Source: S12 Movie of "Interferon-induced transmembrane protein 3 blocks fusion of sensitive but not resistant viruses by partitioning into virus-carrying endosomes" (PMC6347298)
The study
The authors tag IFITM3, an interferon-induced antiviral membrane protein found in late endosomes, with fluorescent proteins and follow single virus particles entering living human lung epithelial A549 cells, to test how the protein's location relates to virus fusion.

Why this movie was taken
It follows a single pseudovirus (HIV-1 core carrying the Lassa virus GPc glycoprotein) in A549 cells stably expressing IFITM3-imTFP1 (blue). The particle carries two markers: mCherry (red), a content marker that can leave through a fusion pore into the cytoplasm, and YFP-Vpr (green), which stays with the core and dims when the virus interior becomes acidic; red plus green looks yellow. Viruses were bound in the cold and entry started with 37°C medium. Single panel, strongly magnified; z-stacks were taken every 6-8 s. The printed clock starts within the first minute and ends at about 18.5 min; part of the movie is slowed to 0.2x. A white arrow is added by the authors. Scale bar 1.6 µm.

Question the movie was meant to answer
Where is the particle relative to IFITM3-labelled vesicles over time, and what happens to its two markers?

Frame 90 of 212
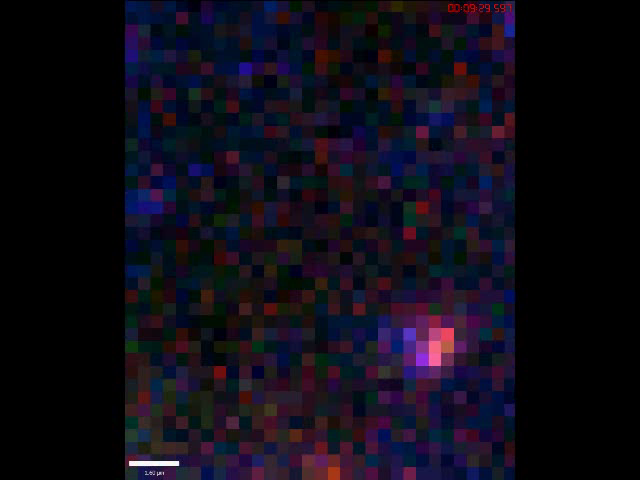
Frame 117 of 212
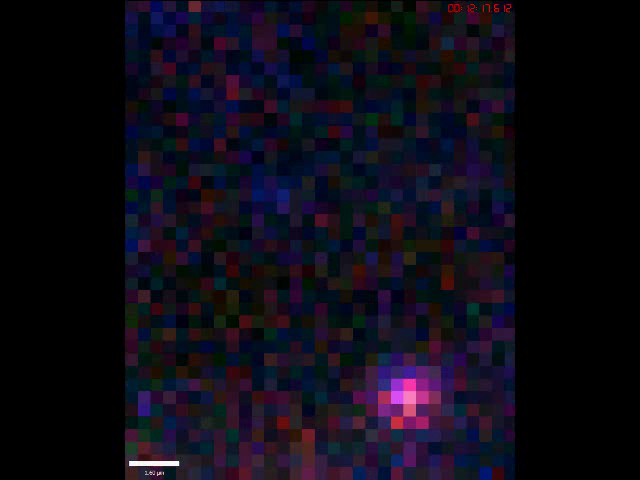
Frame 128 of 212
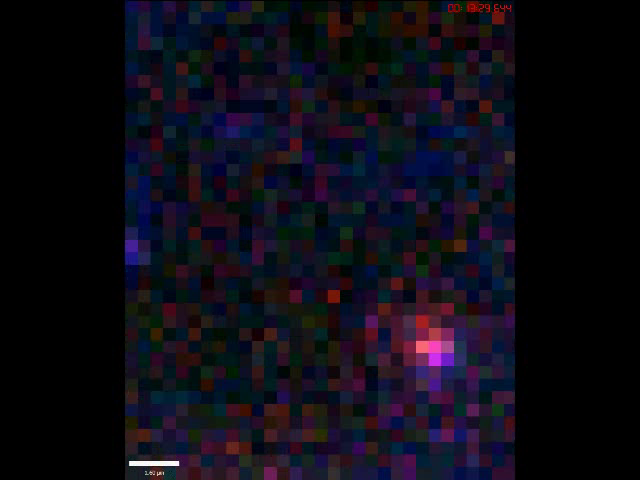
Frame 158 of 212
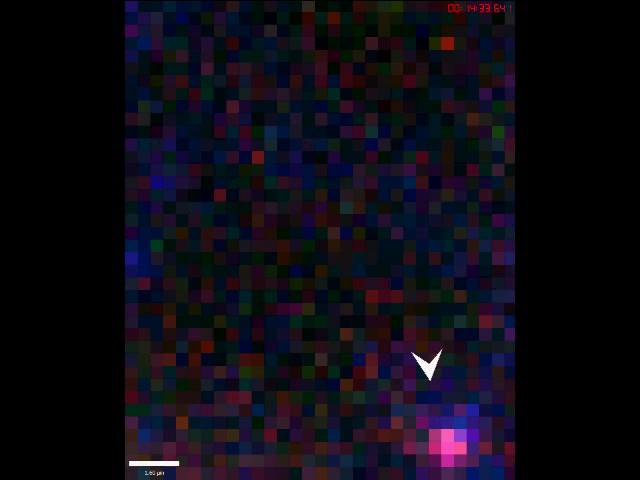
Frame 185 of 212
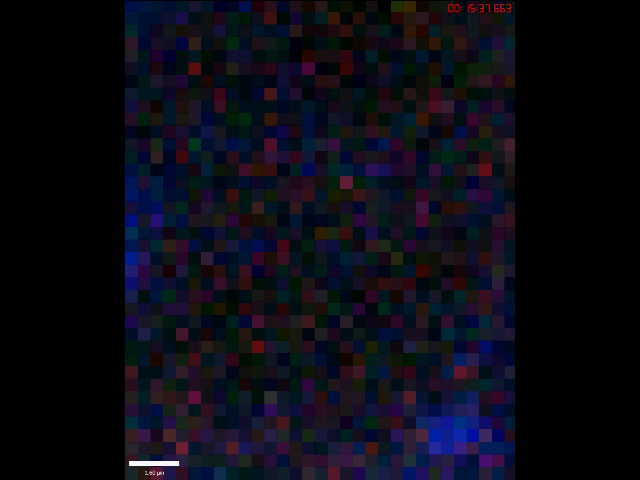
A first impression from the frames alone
The fusion-like event happens at an IFITM3-positive site after about 5 min of continuous association. Seen: imTFP1 stays on or beside the particle from about 9 min 30 s. Compact mCherry is present with imTFP1 at 14 min 42 s (frame 169). At 14 min 50 s (frame 175) mCherry is gone and a strong YFP-Vpr spot has appeared. Established: mCherry loss with YFP re-neutralisation reports a pore to the cytosol, and Lassa GPc is largely IFITM3-resistant. Inference: resistance here may not require avoiding IFITM3 compartments; GPc may open a pore despite nearby IFITM3. Alternatively the carrier's own membrane is IFITM3-poor and only docked to an IFITM3 vesicle. The two readings give opposite mechanisms (tolerance or avoidance), so this event is informative.

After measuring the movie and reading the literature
Lassa pseudovirus opens beside or inside IFITM3-labelled endosome
One Lassa-glycoprotein particle travels with an IFITM3-labelled vesicle and loses its content marker there while its pH marker lights up for a single time point, which the authors already show and call a rare, atypical, transient fusion.

First, the limits. This is one particle. The movie cannot test whether IFITM3 was in the membrane at the pore, whether the pore re-closed, or whether other particles behave alike.

The particle carries mCherry, which escapes through a fusion pore, and YFP-Vpr, which dims when the virus interior acidifies. The reader saw it stay with imTFP1 from about 9:30 and lose mCherry, with YFP reappearing, at 14:49.

That holds. From 9:29 to 14:41 imTFP1 was above background at every time point (minimum z 7.1), and no shifted position matched it; against near neighbours alone the minimum z was 5.2. Blue at the particle's position dropped from 109 to 57-63 when the timing was shifted by three points and to 16-33 by ten or twenty. Red and blue moved together (step correlation 0.88, median offset 0.26 µm). Weaker association, with drop-outs, is present from the start.

Between 14:41 and 14:49 mCherry fell from 2453 to 394 and YFP rose from 677 to 1992, about 75% of its early level. The reader missed the next step: one time point later YFP was back at 494. Slowed playback makes the flash look longer, but frames 170-176 are one image. imTFP1 remained afterwards.

In S11, the Lassa comparison in IFITM3 cells, blue at the fusing particle was not above neighbouring positions (z about 1.3, 12-20% as bright), although about twice the local median. Its blue was only 9 while both virus labels were bright and it lay off the IFITM3 area, which argues against bleed-through. YFP then stayed bright for at least 1.5 min in S11 and for minutes in S10. S8 was not a decisive positive.

The best reading is a short-lived pore opened in, or very near, an IFITM3-positive endosome. Closure is inferred; the core may have left focus near the crop edge. An IFITM3-free patch or a docked carrier remains possible.

The reader's idea that this event may decide between tolerance and avoidance is too strong. The paper's population data favour avoidance (Fig 7), and IFITMs strongly inhibit GPc-driven cell-cell fusion (Fig 8C), against general tolerance.

The essentials are in print. Fig 6E-G shows this particle, its trace, the YFP peak and a pore-closure scheme. The text calls it unique and atypical, one of 'one or two rare examples', and offers IFITM3-free domains. Variable Lassa pores and reversible retrovirus pores are also published. The finding is real and already reported.

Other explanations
1. Same endosome, but the pore opened in an IFITM3-free patch (the authors' suggestion). About 35%, compatible with the main reading; not separable at 0.4 µm pixels.
2. Virus in a separate IFITM3-poor carrier docked to an IFITM3 vesicle. For: offsets up to 0.64 µm before the event (frame 152). Against: step correlation 0.88 over 5 min and mean offset vector near zero (0.02, 0.02 µm). About 20%.
3. Full fusion, with the core leaving the focal range or the crop instead of re-quenching. For: site near the edge, planes 1.5-2 µm apart. Against: no spot reappears. Loss of Vpr from the core takes minutes (PMC4625717 abstract), too slow for one step. About 30%.
4. Endosome leak, or fusion with an internal vesicle, not a pore to the cytosol. An internal vesicle seems too small to dilute mCherry to background (inference). About 10%.
5. Chance overlap or bleed-through. Against: shifted-position and time-shift controls, blue persisting after both virus signals went, and blue of only 9 on a bright two-colour particle in S11. Under 3%.
6. General GPc tolerance of IFITM3. Against: GPc cell-cell fusion falls from about 27% to about 4-10% with IFITM1, 2 or 3 (Fig 8C). About 5%.
Rivals 1 and 2 concern location, 3 and 4 the YFP flash, so the figures do not sum to 100%.

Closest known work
Nearest: PMC6347298 (source, opened): same particle, timing and question; it also reports the YFP re-quenching that the reader missed. Nothing essential is left as new.
PMC9410554 (opened, passages): Lassa pseudovirus YFP recovery with instant, delayed or absent mCherry loss, showing variable small pores; avian DF-1 cells; the IFITM search term returned no passage.
PMC10406333 (opened, passages): virus membrane permeabilisation before Lassa fusion; no IFITM3 co-trafficking in those passages.
PMC3024281 (opened, passages): reversible opening and closure of single retrovirus fusion pores in endosomes; other glycoprotein, no IFITM3.
PMC8915953 (opened, passages): arenavirus pseudoparticles resist IFITM overexpression; cites the avoidance model.
PMC13098200 (opened, passages): cyclosporine A moves IFITM3 to internal vesicles and rescues influenza fusion.
Abstract only: PMC3974867 (IFITM3 arrests influenza after hemifusion) and PMC4625717 (Vpr leaves cores over minutes).

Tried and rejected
Repeated slow-motion frames as independent evidence: frames 170-176 are one image. Chance overlap: rejected by position and time shifts. Bleed-through: rejected.
Results that went against a clean story: blue drop-outs at frames 5, 7 and 50; particle blue in S11 about twice the local median although not above chance neighbours; its time-shift test weak (48 against 39); S8 not a clear positive, as 6-18% of neighbours were as bright. The imTFP1 rise at fusion plotted in Fig 6F was not reproduced: 2416, 2459, 1952 across the event; the movie is display-scaled, so I make no claim.
Tracking failed at frames 72 and 75 (corrected or excluded), in S11 after frame 434, and in S10 where it locked onto the scale bar from frame 24 to 128; none of those stretches was used. S5 was judged by eye.

